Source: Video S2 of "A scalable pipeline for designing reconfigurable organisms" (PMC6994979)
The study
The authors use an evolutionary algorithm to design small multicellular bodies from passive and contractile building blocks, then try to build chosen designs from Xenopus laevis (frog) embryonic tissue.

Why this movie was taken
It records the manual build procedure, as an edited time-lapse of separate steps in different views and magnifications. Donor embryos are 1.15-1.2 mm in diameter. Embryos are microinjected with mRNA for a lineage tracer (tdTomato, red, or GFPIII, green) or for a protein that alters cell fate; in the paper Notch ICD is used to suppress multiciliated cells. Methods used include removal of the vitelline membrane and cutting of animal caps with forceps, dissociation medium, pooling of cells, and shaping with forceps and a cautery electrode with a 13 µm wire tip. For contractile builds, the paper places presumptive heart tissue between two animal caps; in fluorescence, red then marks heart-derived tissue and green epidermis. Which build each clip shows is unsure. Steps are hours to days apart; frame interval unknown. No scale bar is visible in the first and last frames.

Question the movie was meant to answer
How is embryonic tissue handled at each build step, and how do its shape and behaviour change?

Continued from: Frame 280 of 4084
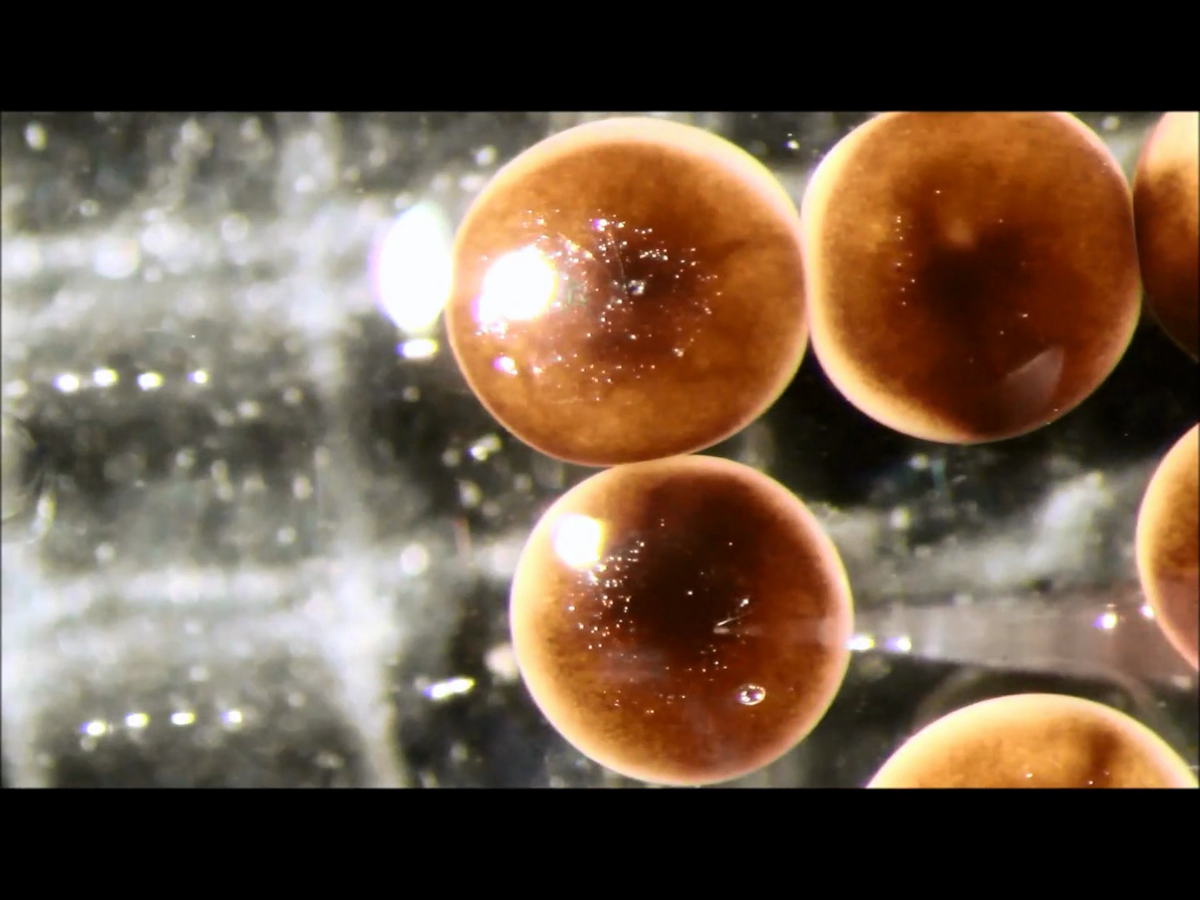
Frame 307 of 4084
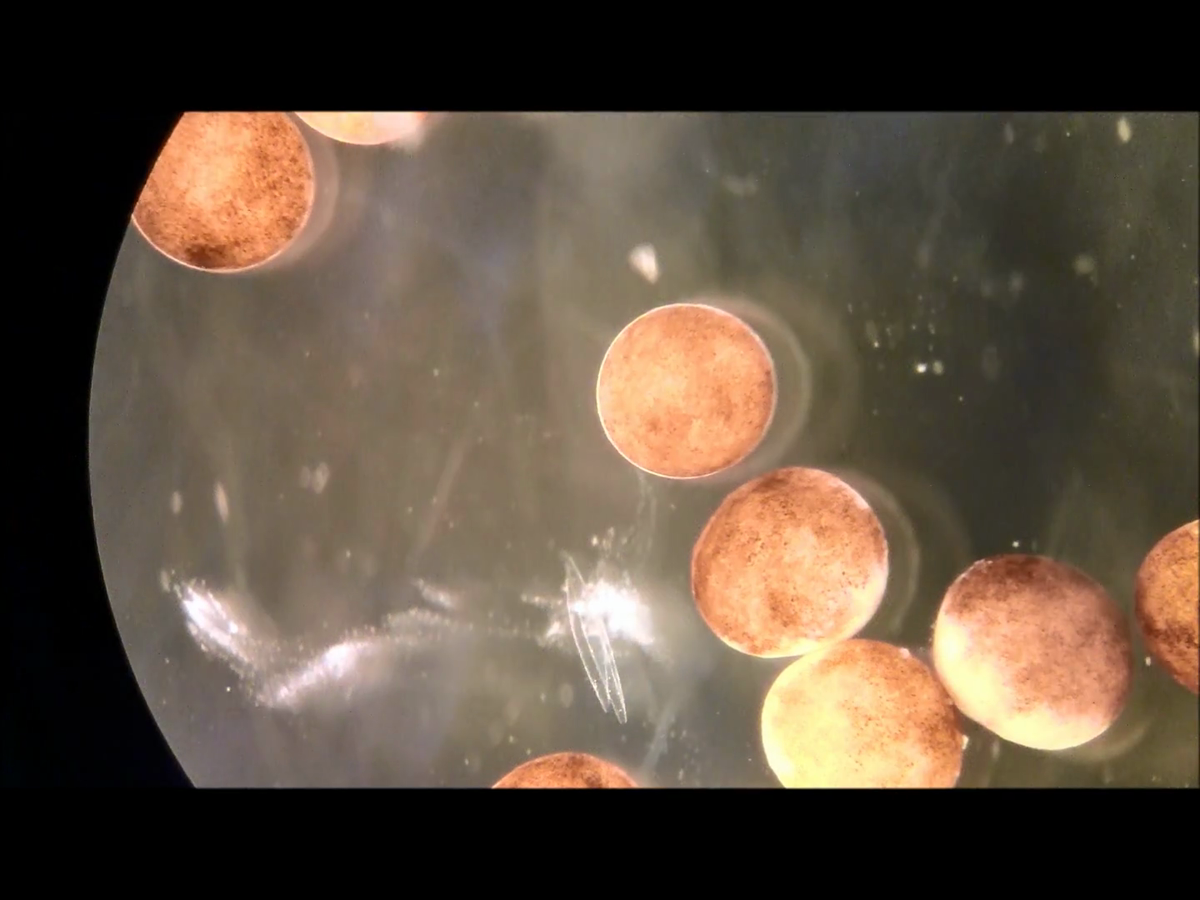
The needle leaves the embryo beside its dark pole, and the surface stays round with no visible leak. As it withdraws, the tip and its mirror-like streak on the embryo separate, so a V-shaped pair of streaks is probably the needle and its reflection and is weak evidence of puncture. The dark line on the embryo injected early in the session has still not deepened.

The movie then cuts to other embryos, or the same ones later, at lower magnification and probably at late blastula to early gastrula stage; the movie's legend gives 24 h at 14 °C before this step, cool enough to fit. The compact dark polar patches have given way to fine, speckled pigment, as expected once cleavage has divided the cortex among many small cells, each with its own share of melanin; the hollow blastocoel beneath a thin roof may add to the paler look. Different lighting could exaggerate this, and no cell borders are resolved. Pale yolky regions still mark the vegetal side. The embryos look uncut and smooth, with no forceps in view. A clear halo beside several of them is probably the vitelline membrane standing off the surface or its shadow, while film-like shreds on the dish floor suggest that others have already been stripped.

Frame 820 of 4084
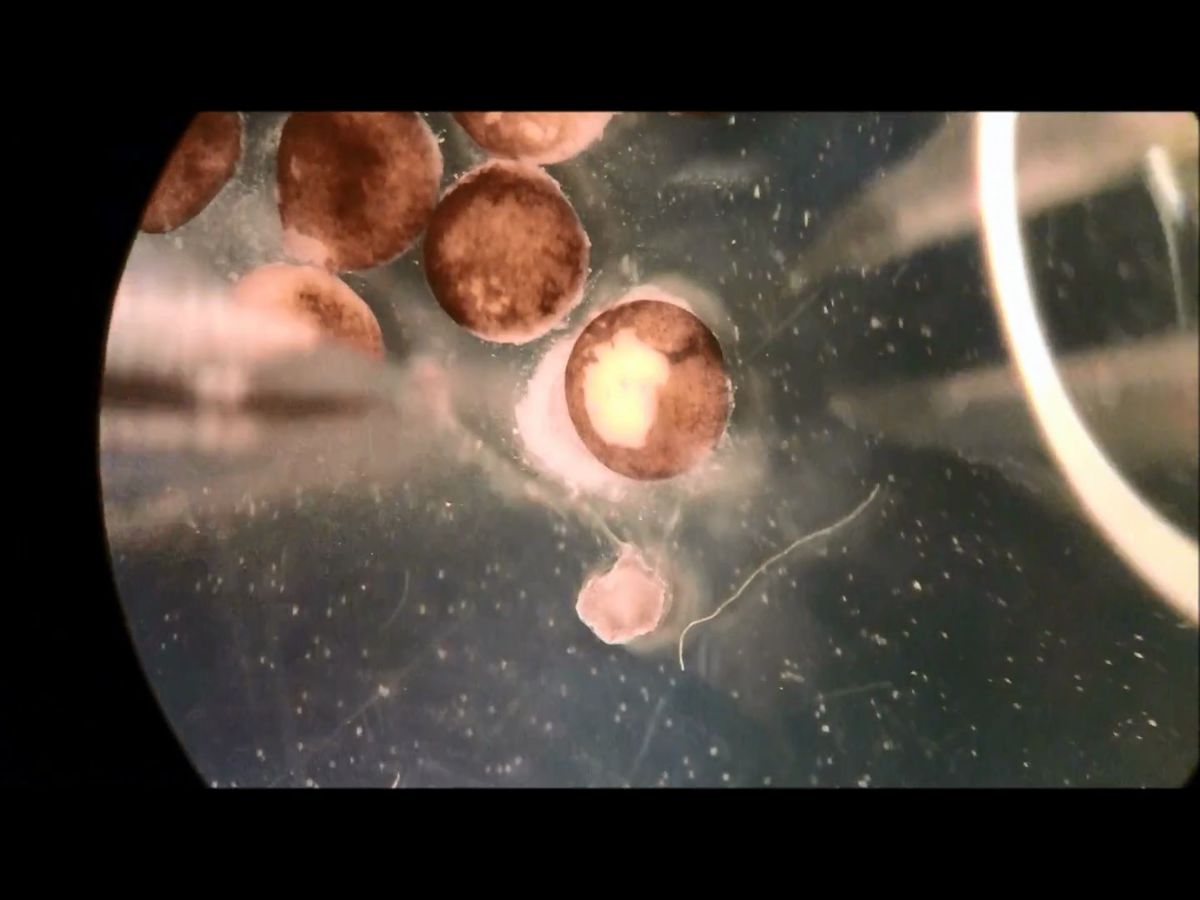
The embryos are first stripped of their vitelline membranes with forceps. One is pinched until pale tissue bulges beside the tips and is turned yolk side up; a transparent sheet is then drawn out into a strand between the two forceps, and the embryo comes free. Films like this collect nearby as more embryos are handled. The freed embryos are mostly rounded, some creased, so their cell sheets and adhesion largely withstand the deformation. One carries a pale marginal bulge, perhaps yolky cells pushed through a tear.

The movie then cuts to another dish, where an embryo is opened through its pigmented animal side. A narrow pale slit lengthens into a curved cut around a pigmented flap, and a broad gap is left once the flap is lifted out in the forceps. The pale interior is likely the yolky blastocoel floor, supporting the blastula-to-gastrula reading. The pale skirt around the embryo may be yolky tissue spreading out through damage.

The small pale piece set down beside it is therefore the excised animal cap, probably inner face up, since melanin lies mainly in superficial cells and deep cells are paler. Its scalloped edge has not visibly rounded up. In other Xenopus work, isolated caps curl and seal within hours; neither explant nor donor shows closure here.

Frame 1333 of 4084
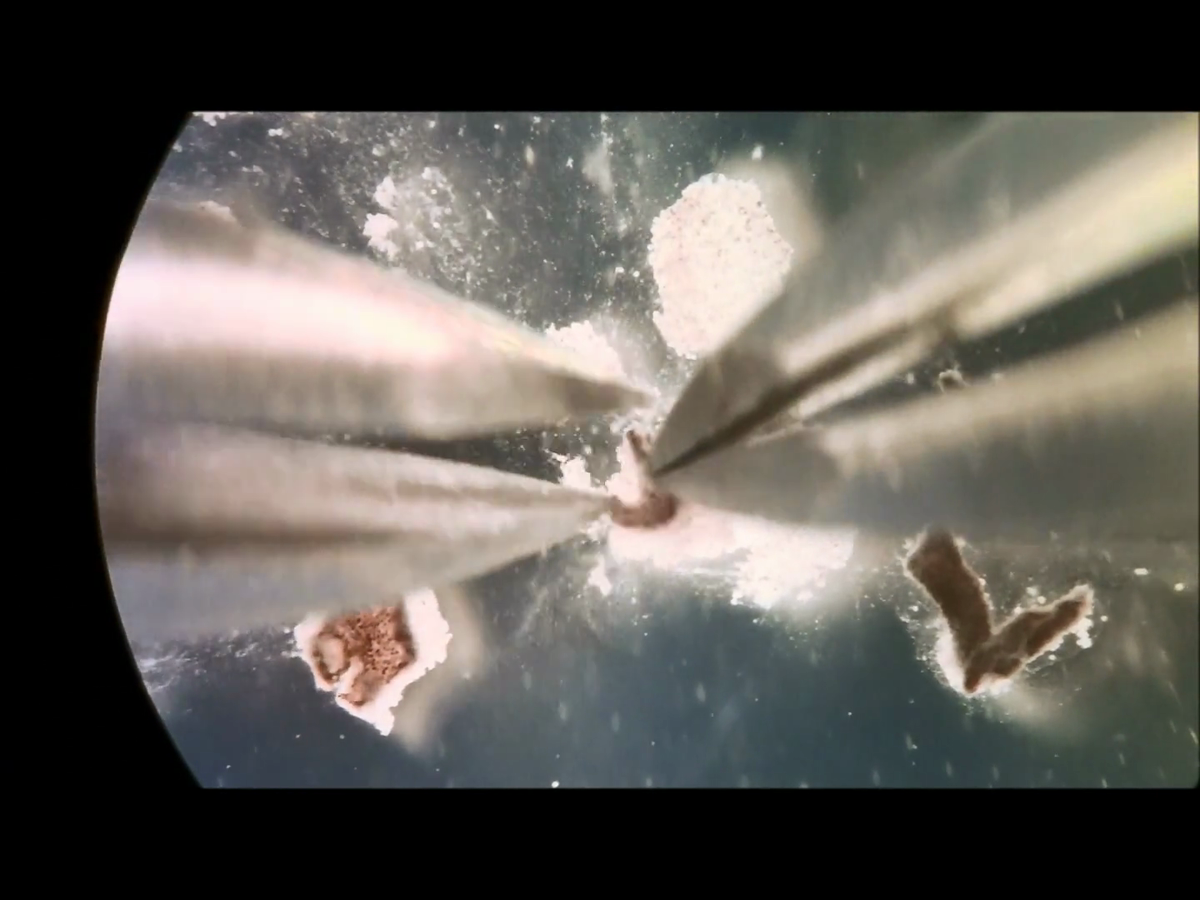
The animal caps have gone from intact explants to tissue whose two layers are coming apart. At first more embryos are opened and four caps collect, three flat and pale and the fourth showing a darker face, which supports my inner-face-up reading of the others. The opened donors show no evident closure.

The movie then cuts to explants with pigmented centres ringed by loose white cells, probably after the 10 minutes in dissociation medium that the legend gives. Calcium removal would disable cadherin adhesion, so deep ectodermal cells spill out as grains. The superficial layer stays coherent, probably because its tight junctions resist; in other Xenopus work brief calcium- and magnesium-free medium separates these same two layers [PMC6994656]. The forceps lift pigmented sheets off the pale cells one explant after another, leaving a growing white granular patch and, set aside, three dark sheets almost bare of pale cells. Those sheets have narrowed or folded, through handling, epithelial tension, or both.

The pale deep cells are probably what will be pooled and the pigmented layer discarded, though neither is shown yet.

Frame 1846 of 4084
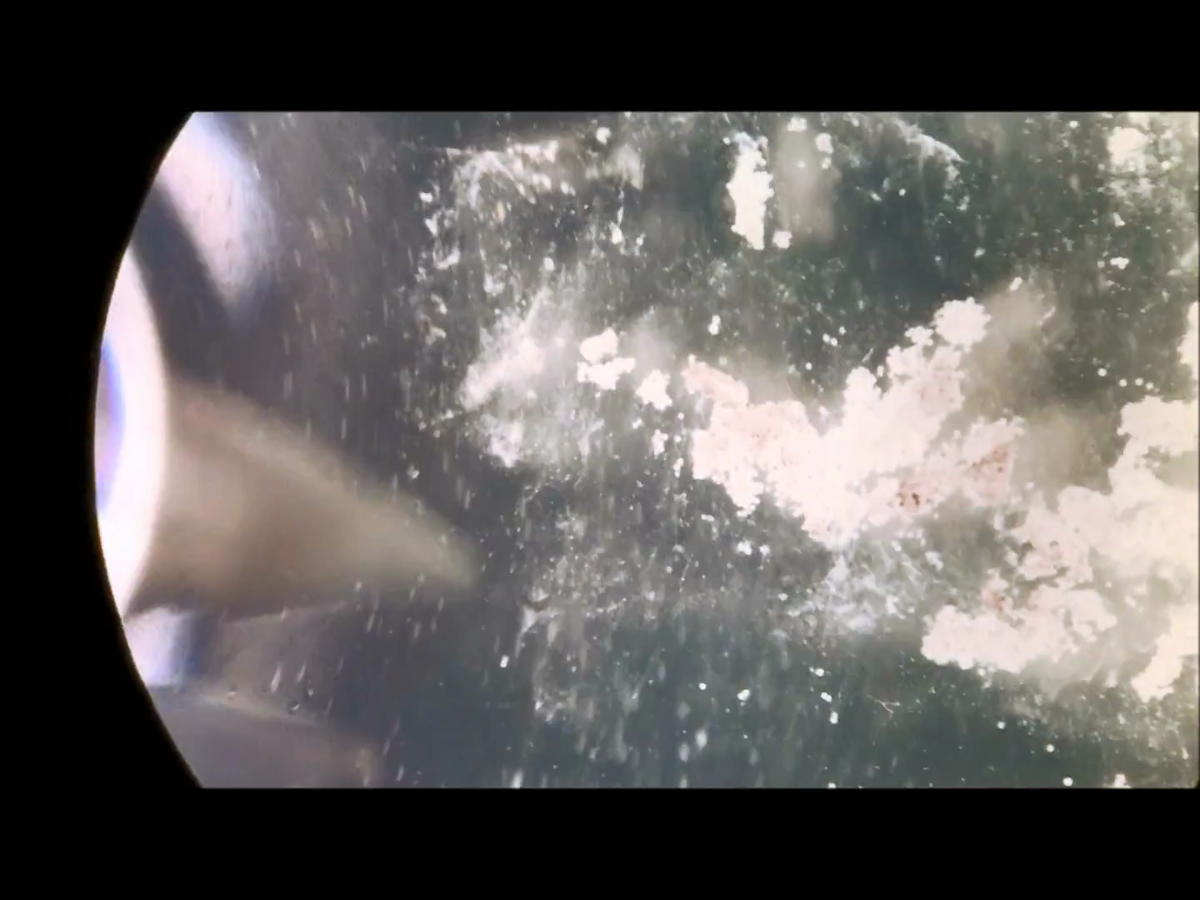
The pale deep cells are now largely separated from the pigmented layer and have lost their tissue form. Forceps peel explant after explant, and the dark sheets come away as folded but intact pieces, while the pale cells beneath break into clumps and swirl as a loose cloud when stirred. This difference supports calcium-dependent cadherin adhesion failing in the deep layer while tight junctions hold the superficial epithelium together.

One waiting explant has a shrunken, concave pigmented sheet with darker edges inside its pale ring. Its edges are probably curling or pulling inward as the deep cells let go, and it barely changes while its neighbour is peeled.

No dark sheets remain in view by the end, only ragged pale clumps, scattered grains and a few brownish patches that are probably leftover superficial cells. Their absence fits removal, although the dish has moved. The clumps suggest incomplete dissociation. A blurred tool hovers nearby, but pooling is not yet shown.

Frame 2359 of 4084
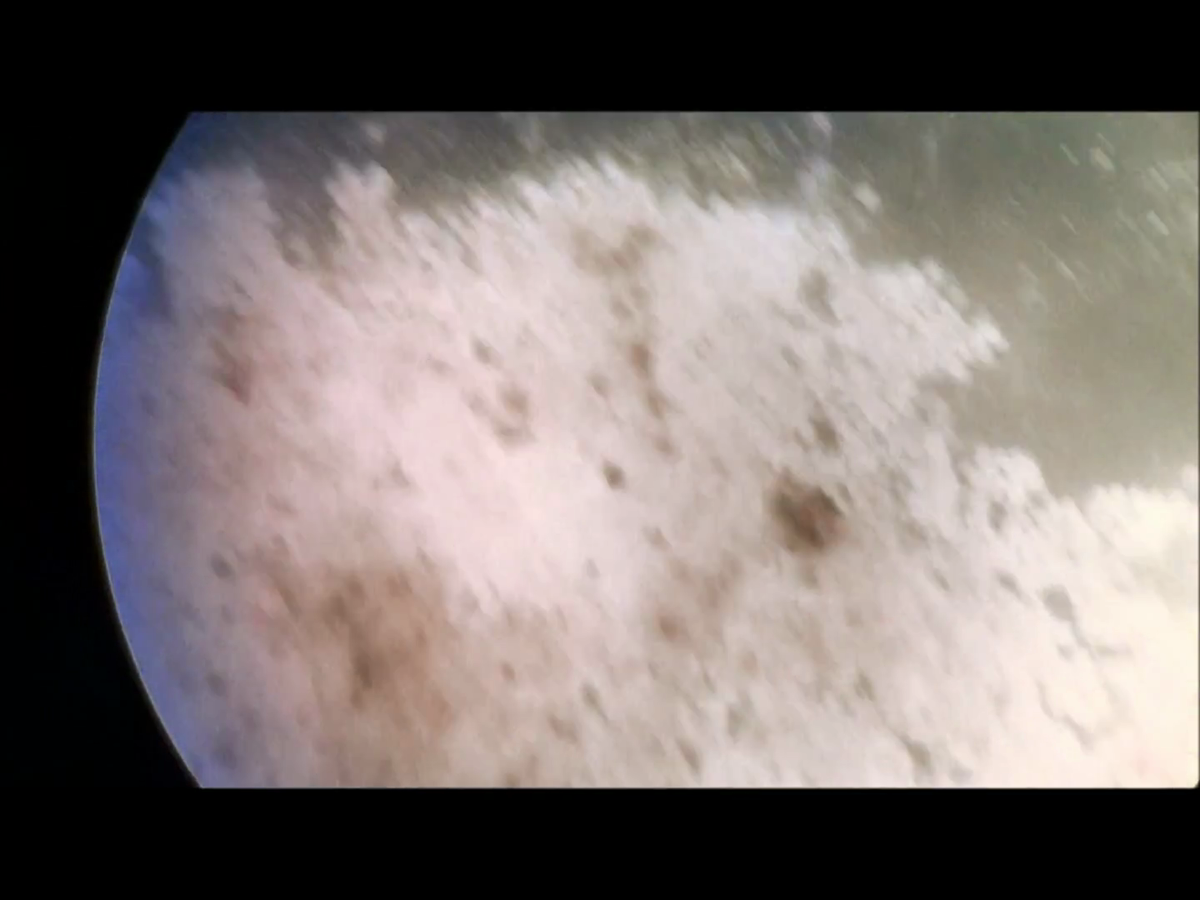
The two layers are now being sorted: pigmented sheets are cleared away and the pale deep cells are gathered into one dense mass, probably a heap rather than re-formed tissue. At least one more explant, its dark sheet still inside a ring of pale cells, is peeled first and leaves a white mound. Discarded sheets lie elsewhere in the dish, still folded and coherent while the deep cells around them crumble, and forceps move them off. Their absence at the end of the last step therefore reflected the view.

An open-ended glass pipette then works beside the cells. It takes up a dark sheet, which shows inside the glass and is then gone, so the superficial epithelium is being removed as whole pieces. Loose grains streak past in moving fluid, and the jets dent the edge of the pale material, which goes from a ragged layer with gaps to a more compact bank. Flow and settling explain this better than cell migration.

A closer view at the end makes the bank look larger and resolves rounded cells along its frayed edge. If calcium is still absent, cadherins should hold them only weakly. Brown patches in the bank may be leftover pigmented cells; some darker spots are probably gaps. Transfer to calcium-containing medium and re-adhesion are not yet shown.

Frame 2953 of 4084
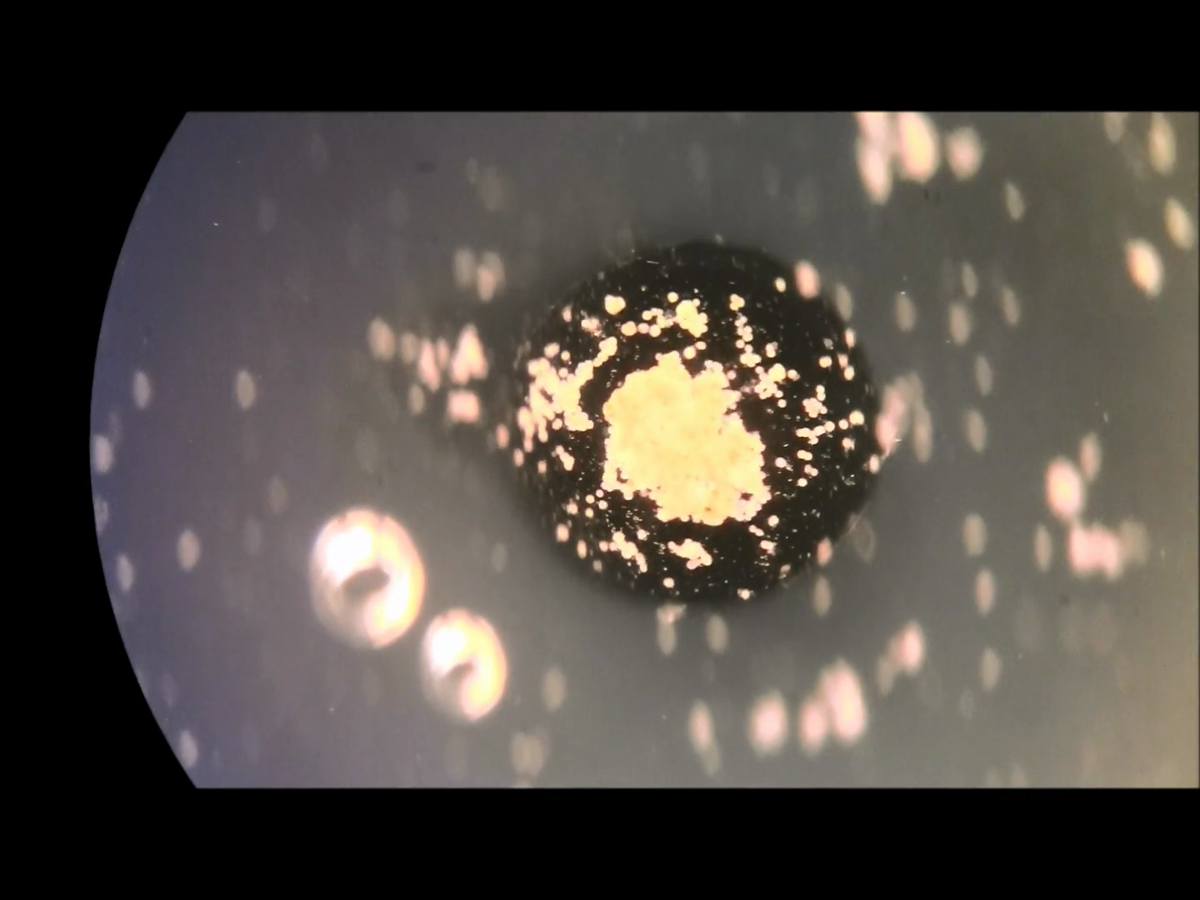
The pooled deep cells have gone from a loose suspension to an aggregate that is pulling itself together. A close view first resolves the margin of the heap as separate rounded cells, touching but barely flattened against each other, as weak adhesion would leave them. A pipette then releases them as a plume of grains into dark round wells, probably non-adhesive depressions that concentrate the cells by settling. One well receives a loose mound with many strays, and another is filled to its rim.

The movie then cuts to a sparser well, where rounded cells surround a ragged central mass. That mass shrinks to about three-quarters of its starting diameter and its edge becomes better defined, opening a gap from neighbours left behind, while cells outside the well keep their positions. Flow or simple settling explains this poorly; cohesion and contraction within the mass fit better. Calcium has probably been restored, letting cadherins link the cells and cortical actomyosin draw them together. In other Xenopus work, deep ectoderm cells isolated this way adhere into compact spheres in under 2 h [PMC6994656].

Some peripheral cells also form small clumps, but many stay isolated, probably too far away to make contacts. The scalloped margin suggests re-adhesion is under way but rounding and a sealed epithelium are not yet achieved.

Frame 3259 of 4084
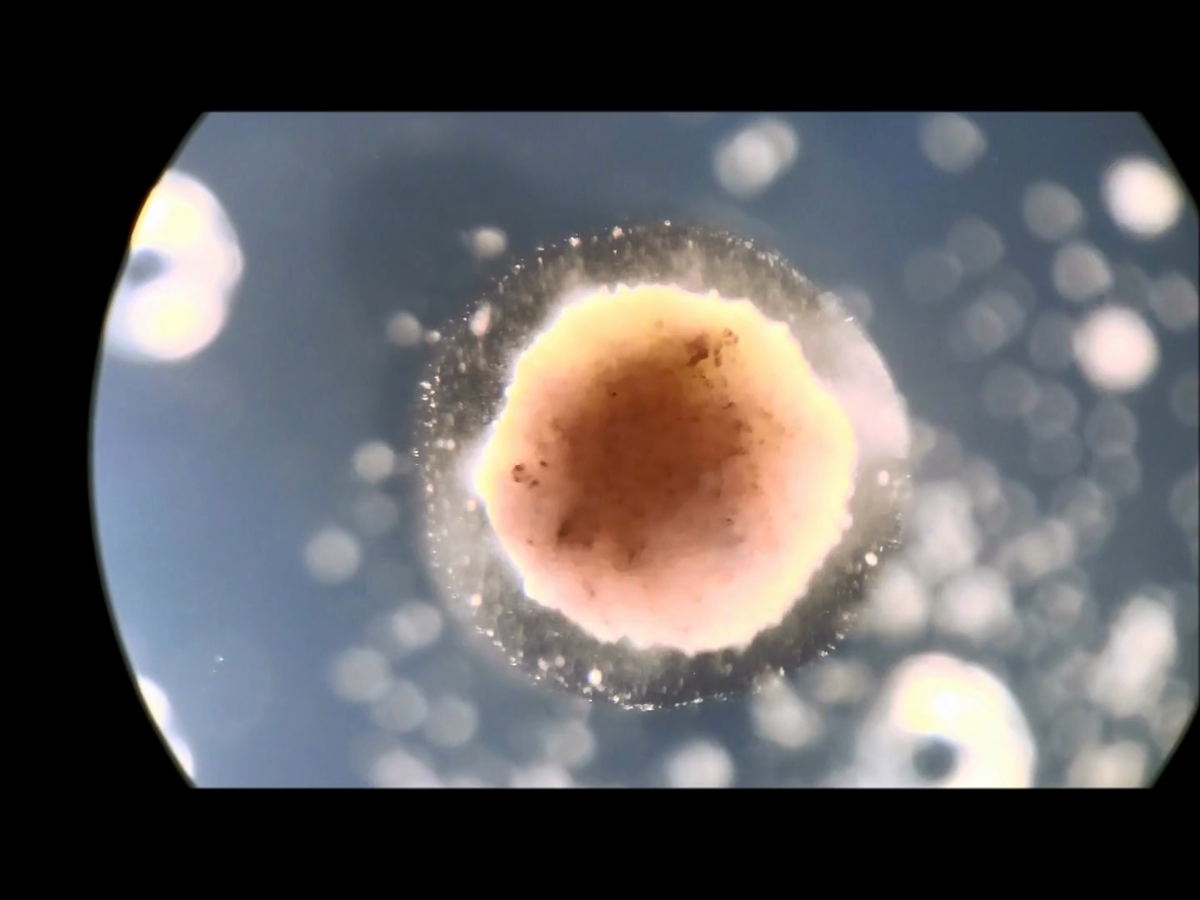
The pooled deep cells are becoming a cohesive tissue. The sparse mass keeps tightening to the end of its recording, losing roughly another eighth of its diameter without slowing, while some stray cells around it join into clumps.

In a fuller well, shown next, the cells start as a disc reaching almost to the wall, then draw inward on nearly all sides to about three-quarters of the starting diameter: slowly at first, fastest before the halfway point, and at about a third of that speed by the end. Cells outside the well stay put, so neither flow nor zoom explains this. Spreading cadherin contacts and cortical tension probably squeeze out fluid and heap the cells into a taller mound, although height is not seen. A few cells and a pale patch stay behind at the wall, probably beyond the pull of the mass.

The centre darkens as the mass narrows, while the surroundings brighten slightly, so dimmer lighting is not the cause; thickening and crowding of melanin-bearing cells are likelier. Several small dark clusters also sharpen near the surface; these may be leftover superficial cells sticking together or constricting, so pigment removal was incomplete. The margin is still bumpy, with no sealed epithelium evident. The slowing suggests that tension is nearing balance with the packed cells' resistance.

